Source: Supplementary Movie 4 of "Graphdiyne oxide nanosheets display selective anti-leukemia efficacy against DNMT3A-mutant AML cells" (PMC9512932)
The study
The authors treat human AML cell lines, with or without mutations in the DNA methyltransferase gene DNMT3A, with graphdiyne oxide (GDYO) or graphene oxide (GO) nanosheets, and examine the cells' survival, adhesion and actin cytoskeleton.

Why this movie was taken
It is the PBS (no nanosheet) control for HL-60, a DNMT3A-wild-type AML line; companion movies show HL-60 with GDYO or GO. The cells express Lifeact-tdTomato, a fluorescent label for F-actin, and were attached overnight to fibronectin-coated glass-bottom dishes. Single panel, TIRF live imaging, shown in false colour; the colour scale is not given, but blue to red to orange probably means low to high signal. The methods say images were taken over 48 h, every 10 min, with treatment added at time zero; the caption says 48 h. The file has only 39 frames (about 16 distinct) and no clock or scale bar is visible, so the real time of each frame is unsure.

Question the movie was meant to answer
How do the F-actin signal and the shape of an untreated HL-60 cell behave over the imaging period?

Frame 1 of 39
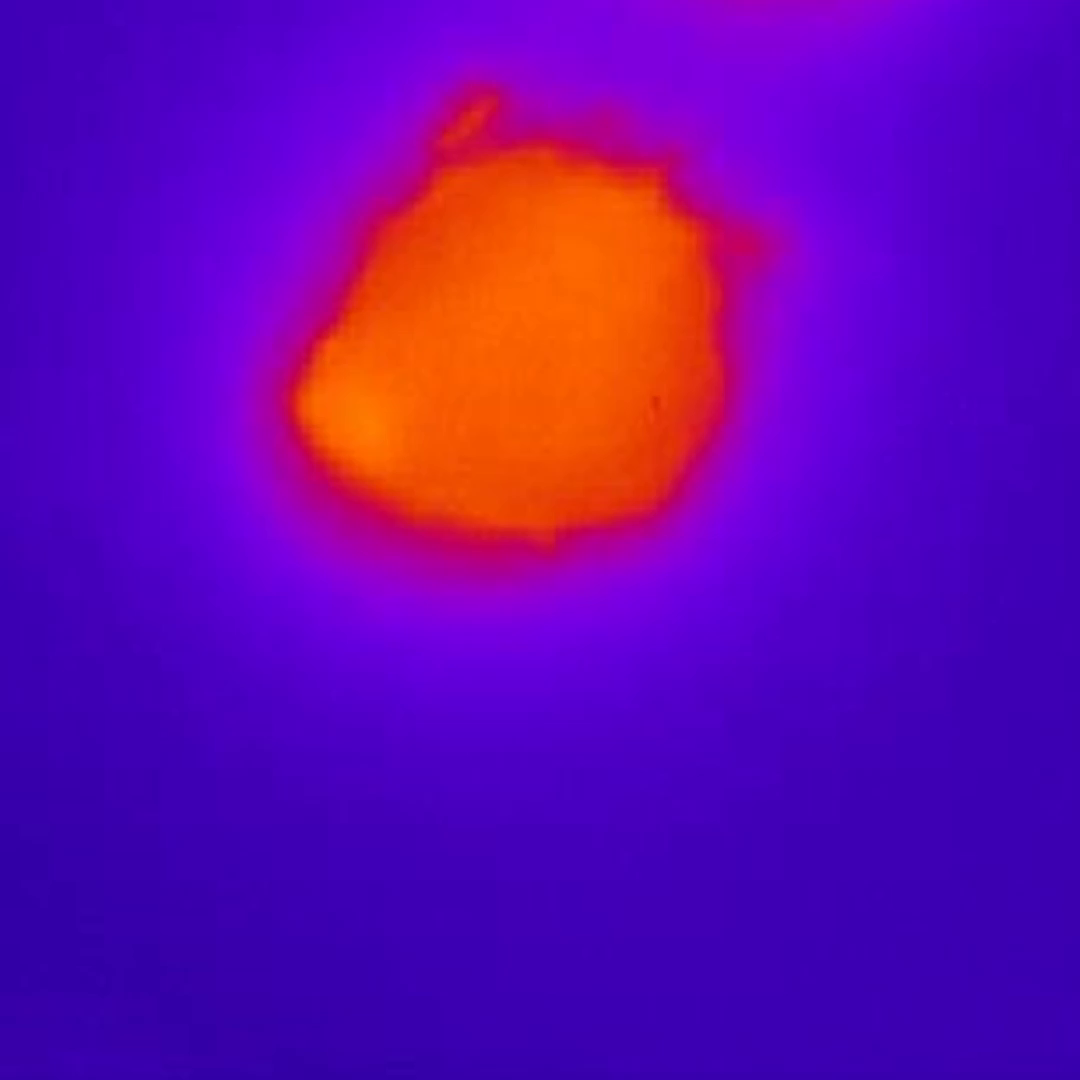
An HL-60 cell, a human promyelocytic leukaemia cell with normal DNMT3A, sits on fibronectin, which such cells generally grip through β1 integrins such as α4β1 and α5β1. In leukocytes, integrins couple to a thin cortical actin meshwork. Arp2/3 and formins polymerise actin to push out ruffles and spikes, cofilin recycles it, and myosin II contracts it, so the cell's shape reflects a running balance of these activities. Lifeact-tdTomato binds F-actin reversibly, although its unbound pool also fluoresces. This cell receives only PBS, so it shows how much actin and shape change occurs without nanosheets, the baseline for judging GDYO or GO.

At the start, the cell appears attached, with an intact outline and strong Lifeact signal across its whole body. It is compact but asymmetric: one end tapers to a blunt pole where signal is highest, probably a local actin accumulation or simply thicker or closer-apposed cytoplasm. Away from that pole, the margin carries a short, loop-like projection and a fainter one, probably small ruffles or filopodia, suggesting an active cortex. Whether the tapered pole is a front or a rear cannot be told from one frame. No stress fibres or adhesion-linked bundles are resolved; the broad glow around the cell suggests out-of-focus light contributes, so brightness is not purely basal F-actin.

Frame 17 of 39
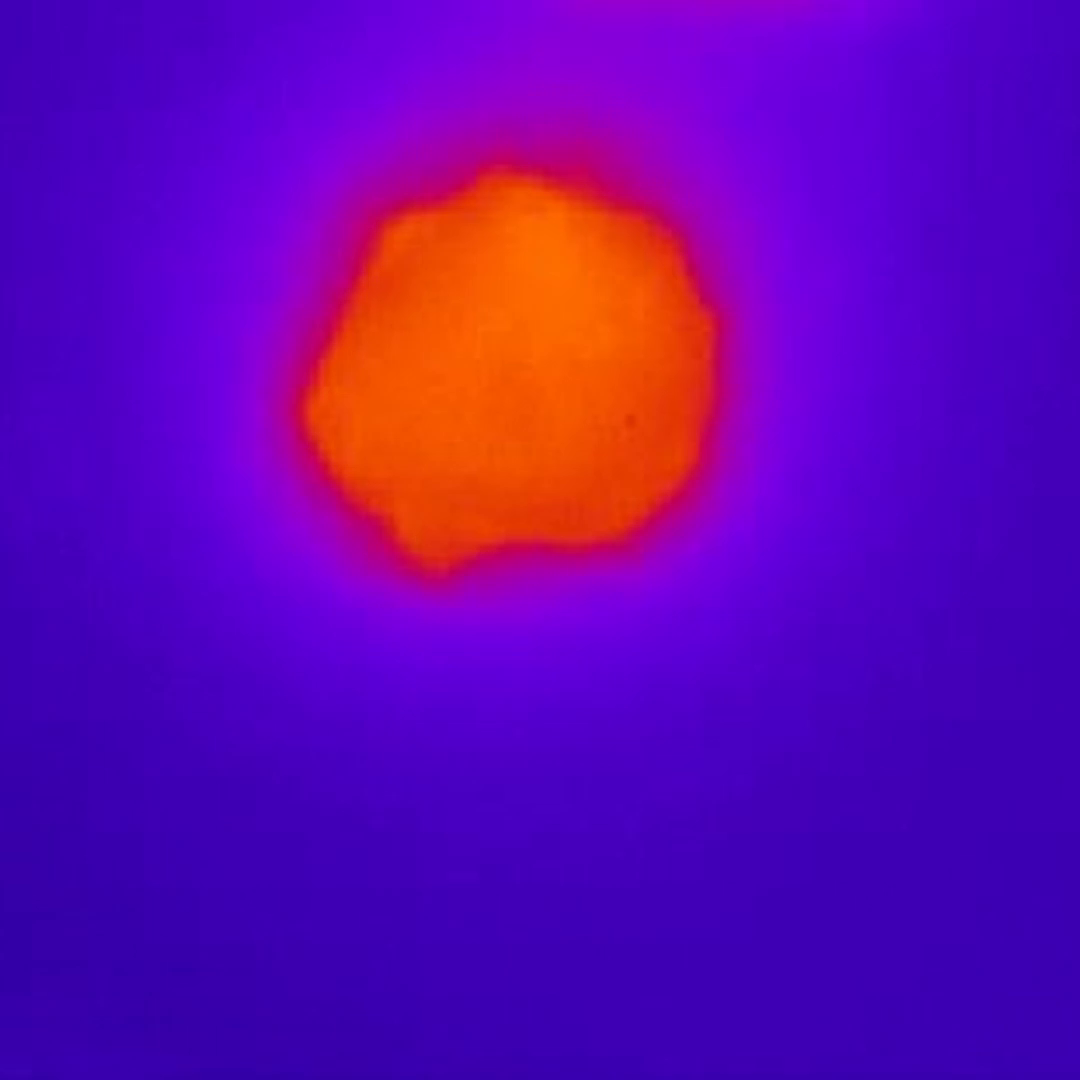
The cell is remodelling its edge while staying in place and keeping its F-actin signal. It has withdrawn the loop-like projection and its fainter neighbour, and has pushed out a blunt lobe on the flank beside the formerly tapered pole, with a shallow indentation next to it. The lobe is probably local Arp2/3-driven protrusion, though a bleb refilled with cortical actin could look similar. Retraction elsewhere probably reflects filament disassembly by cofilin together with myosin II pulling on the cortex.

The tapered pole has blunted and lost its bright spot, while a milder, broader high-signal zone now lies toward the side where the projections stood. That accumulation was therefore transient, not a fixed front or rear, although a change in thickness or closeness to the glass could contribute. The cell is rounder but barely displaced, suggesting its adhesions hold without persistent polarity. Lifeact signal stays strong across the body, so there is no sign of wholesale actin loss under PBS.

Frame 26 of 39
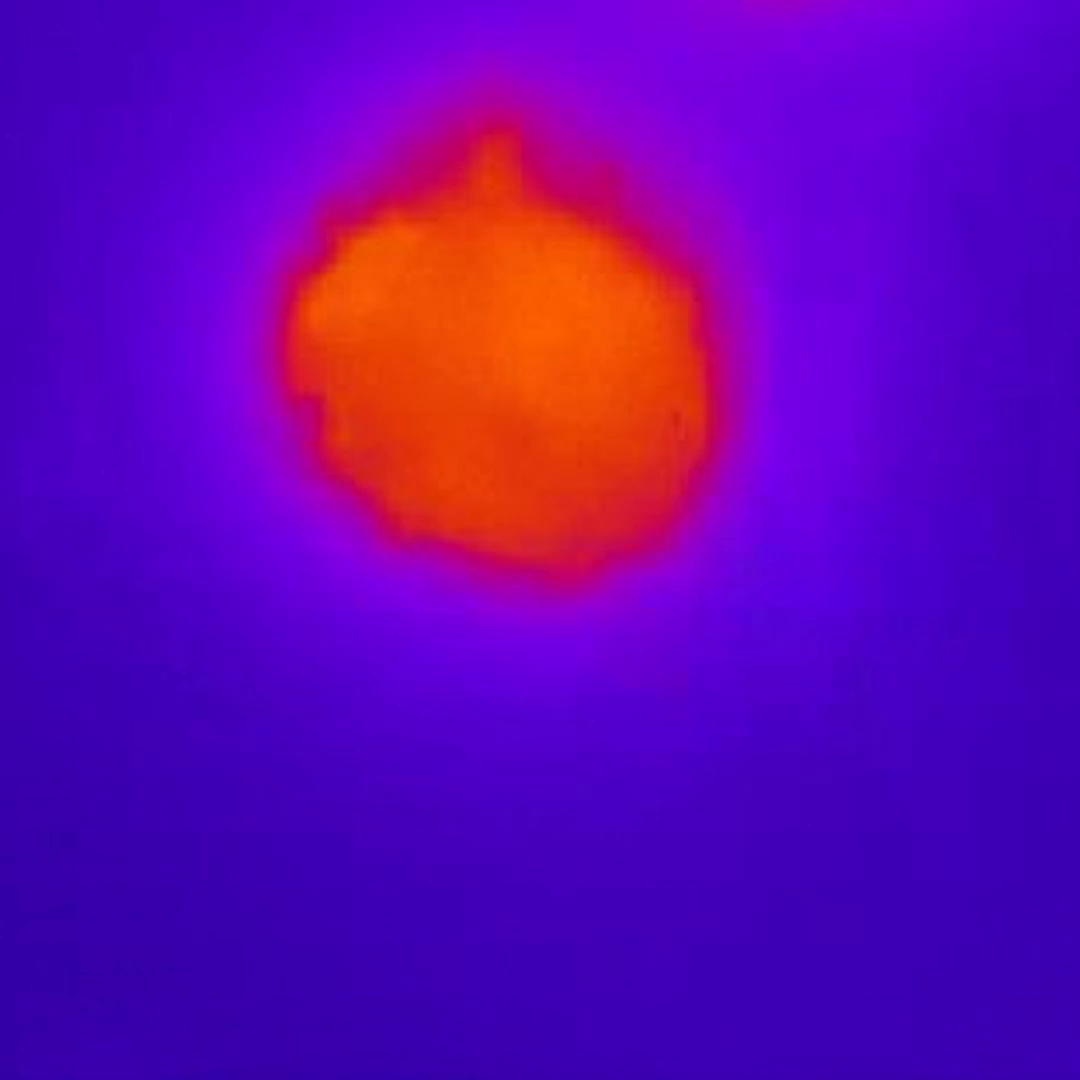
The cell keeps cycling its cortex through protrusion and retraction without moving away. It has taken back the blunt lobe, and the neighbouring indentation now bulges outward, so that lobe did not become a lasting front. On the opposite side, where the earlier projections stood, it has extended a narrow spike flanked by a weaker-signal fringe. The spike is probably a bundled, filopodium-like protrusion driven by formins, and the fringe perhaps a thin ruffle, though a retraction fibre or out-of-focus membrane could look similar.

The adjacent shoulder has also swelled and gained a Lifeact-rich patch, while signal has weakened at the margin opposite the spike. This suggests that actin activity is biased toward the spike side, but partial lifting of the opposite margin from the glass could also dim it. Myosin II contraction probably helps reshape the cell, while its integrin adhesions appear to hold. Most of the body keeps strong signal, so under PBS this is redistribution rather than general F-actin loss.

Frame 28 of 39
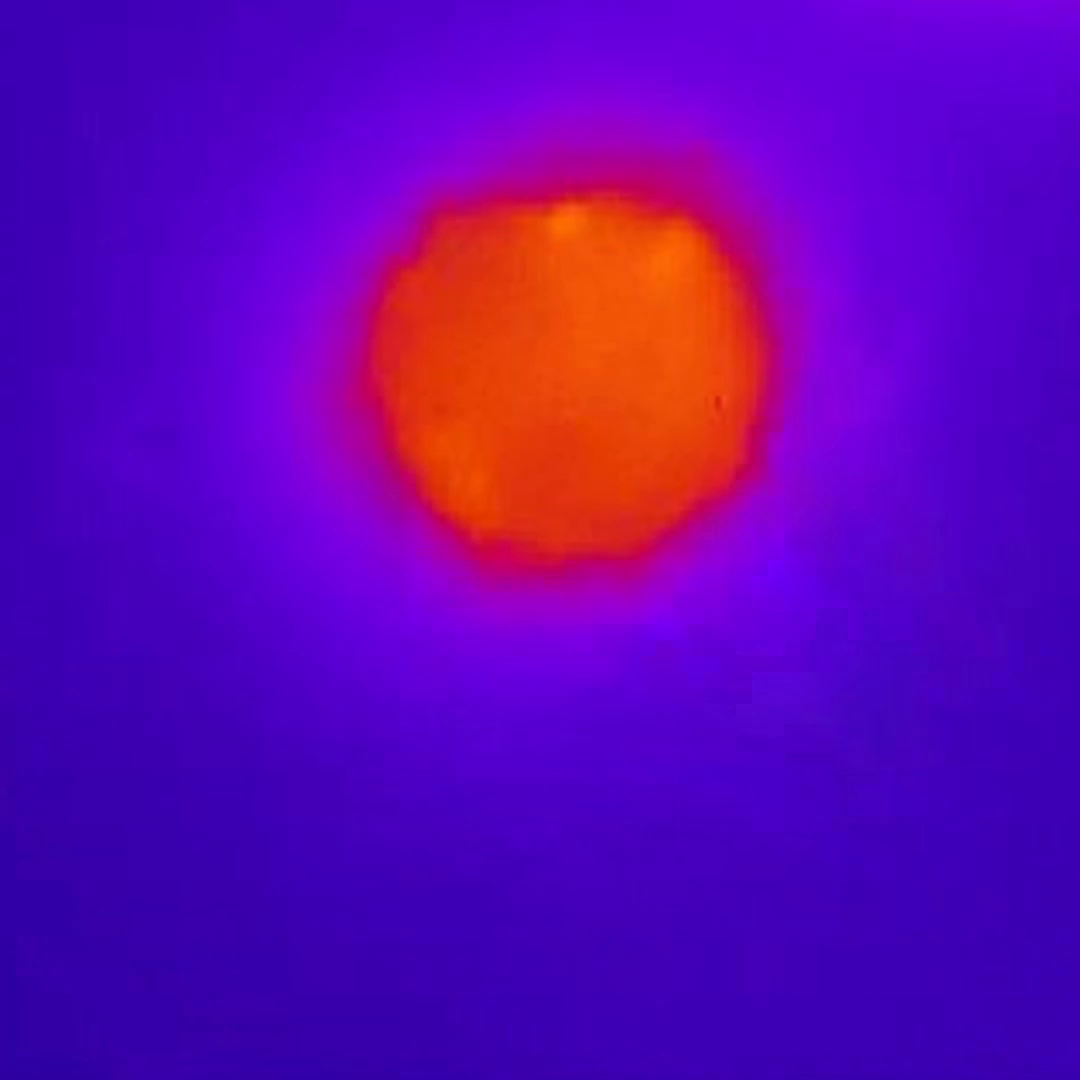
The HL-60 cell first shifts and lengthens, then rounds up, drawing its protrusions back into a smoother, more compact body, probably as myosin II tension in the cortex outweighs local actin-driven protrusion. The spike first shortens to a blunt bump and the Lifeact-rich shoulder sharpens to a point, while the flank opposite that shoulder moves outward. The shoulder's own margin then pulls inward, perhaps as integrin contacts there let go, while the opposite flank stays out. Spike and point are then gone, leaving a nearly circular outline with a footprint about a tenth smaller. Signal on the old shoulder has weakened, so that actin-rich patch was also short-lived.

Small Lifeact-rich foci now sit near the spike's former base, at a slight new shoulder on the far side of the spike from the old one, and at the margin opposite this new shoulder. They may be filaments from collapsed protrusions or new cortical patches; folded membrane could look similar. The fringe on the spike side persists. The first step mostly fits a shift of the whole outline, and a neighbour's glow moved the same way but farther, so field drift may contribute and migration is unproven. Signal stays high across the body, arguing against general F-actin loss.

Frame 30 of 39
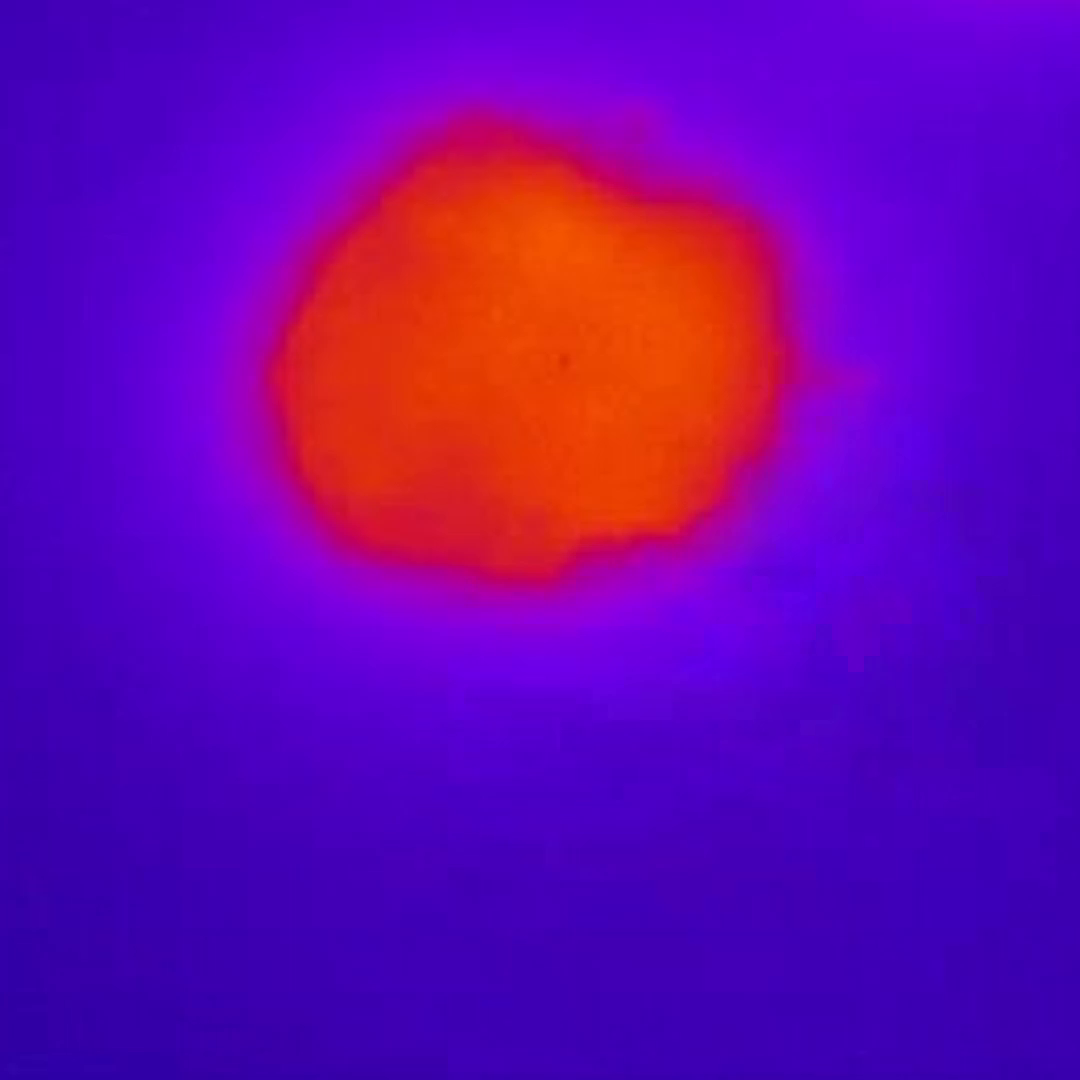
The HL-60 cell has reversed its rounding and is spreading again, probably because actin-driven protrusion and new integrin contact with fibronectin now outweigh cortical tension. Its footprint grows in two similar steps, by about a third in all, passing through an oval. The flank away from the new shoulder advances most in both steps, while the shoulder side moves little, so this is spreading rather than field drift. On the former spike side, the body bulges into the weak-signal fringe, fitting a thin ruffle that later filled, and an indentation separates this bulge from the new shoulder. A faint, thin projection, perhaps a filopodium, appears below that shoulder.

The Lifeact-rich foci weaken but remain visible through the first widening, then disperse, so they were transient cortical patches rather than stable adhesions. A weaker-signal zone now lies at the margin opposite the fringe, perhaps a thin or actin-poor lobe, or membrane slightly off the glass. Average brightness barely changes as the footprint grows, so the Lifeact signal summed over the cell rises with it. The newly spread area therefore carries its own signal, which fits more cortex coming close to the glass better than a fixed actin pool being thinned out. The rounding under PBS was therefore reversible, not a sign of detachment or death.

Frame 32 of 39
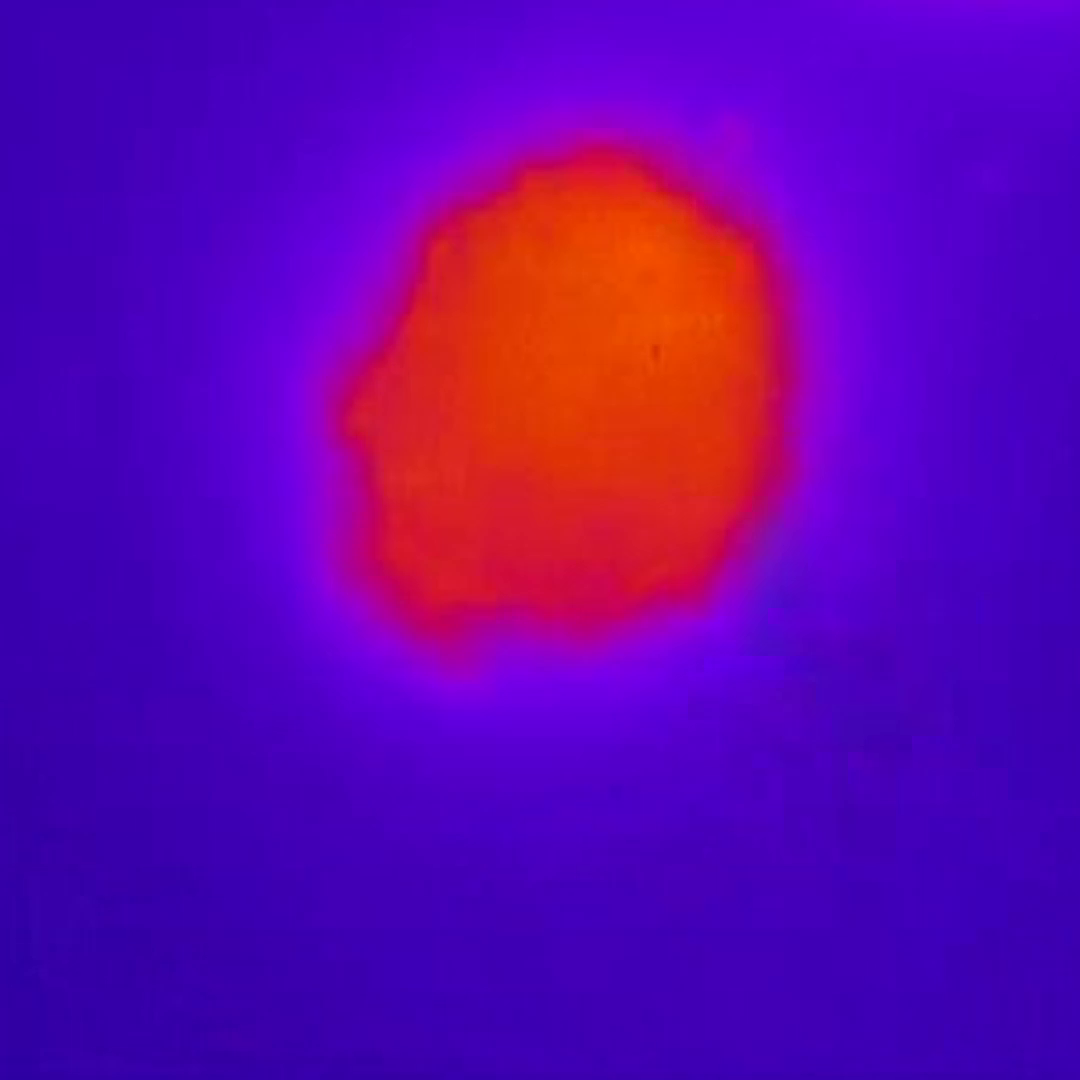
The HL-60 cell switches from spreading to redistributing its edge. In the first step the flank that had just advanced pulls back, so that spread did not become a lasting front. The margin opposite the former spike side moves out, and the new shoulder side stays nearly in place. One margin withdrawing while another advances is a real change of shape, probably myosin II contraction on one side and Arp2/3-driven growth on the other. The indentation beside the shoulder fills and the faint projection below it disappears.

In the second step the whole outline moves away from the former spike side, so drift of the field or of the cell may explain much of the further advance there and the drawing in of the bulge. Local remodelling still shows. The withdrawing flank leaves a small point near its recent margin, perhaps an integrin contact tethering it against tension, though a small ruffle could look similar. The advanced margin now ends in two uneven lobes with a broader weaker-signal zone, which may be thin lobes or lifted membrane.

Lifeact signal is now highest toward the new shoulder, perhaps partly because the cell is thicker there. The body has also dimmed to about 15% below its starting level above background, so redistribution is accompanied by a modest fall in signal; bleaching, focus or some F-actin loss could each cause it.

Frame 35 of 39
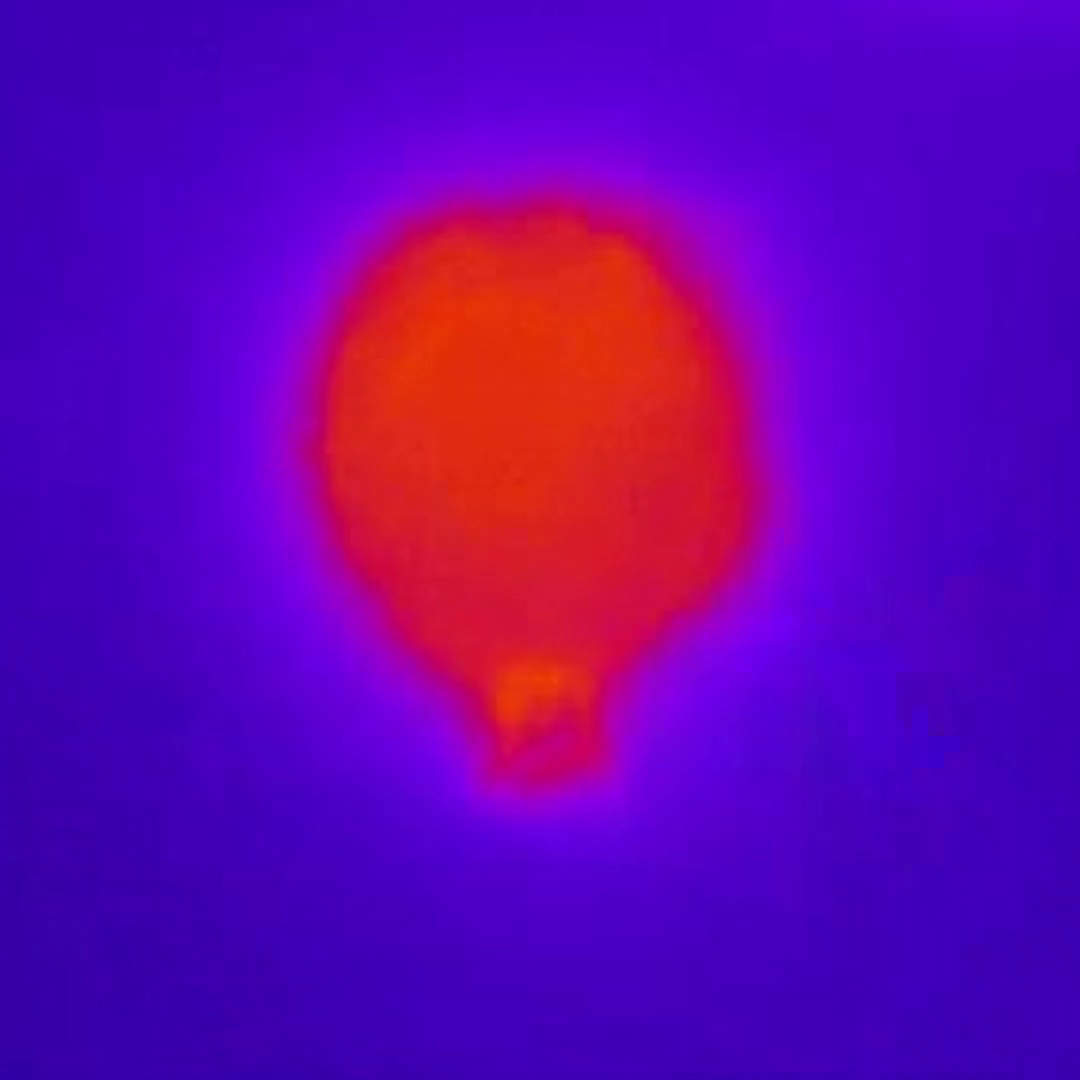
The HL-60 cell has broken its near-round symmetry by abruptly pushing out a stout, necked protrusion from the margin opposite the former spike side. It first smoothed its outline, merging the two lobes and absorbing the possible tether point. A Lifeact-rich band then lit up along the margin where the weaker-signal lobe had been, so actin or closer contact did enter that lobe. One step later the band was gone, and the cell had spread to its largest footprint so far by advancing its former spike side and the neighbouring flank. A small bump with a Lifeact-rich focus topped that side. The newly spread side and bump then retracted as the large protrusion appeared from the opposite margin.

Lifeact signal is strongest near the protrusion's base and weaker toward its tip. A bleb driven out by myosin II-generated pressure, with cortical actin at its neck, would fit; an Arp2/3-driven pseudopod or a uropod-like rear is also possible, so direction cannot be assigned. The body has drawn in on the former spike and shoulder sides while the neighbour's glow barely moved, suggesting contraction and shape change rather than field drift. The shoulder's high-signal zone has evened out and the body is slightly dimmer, but clear Lifeact signal persists under PBS.

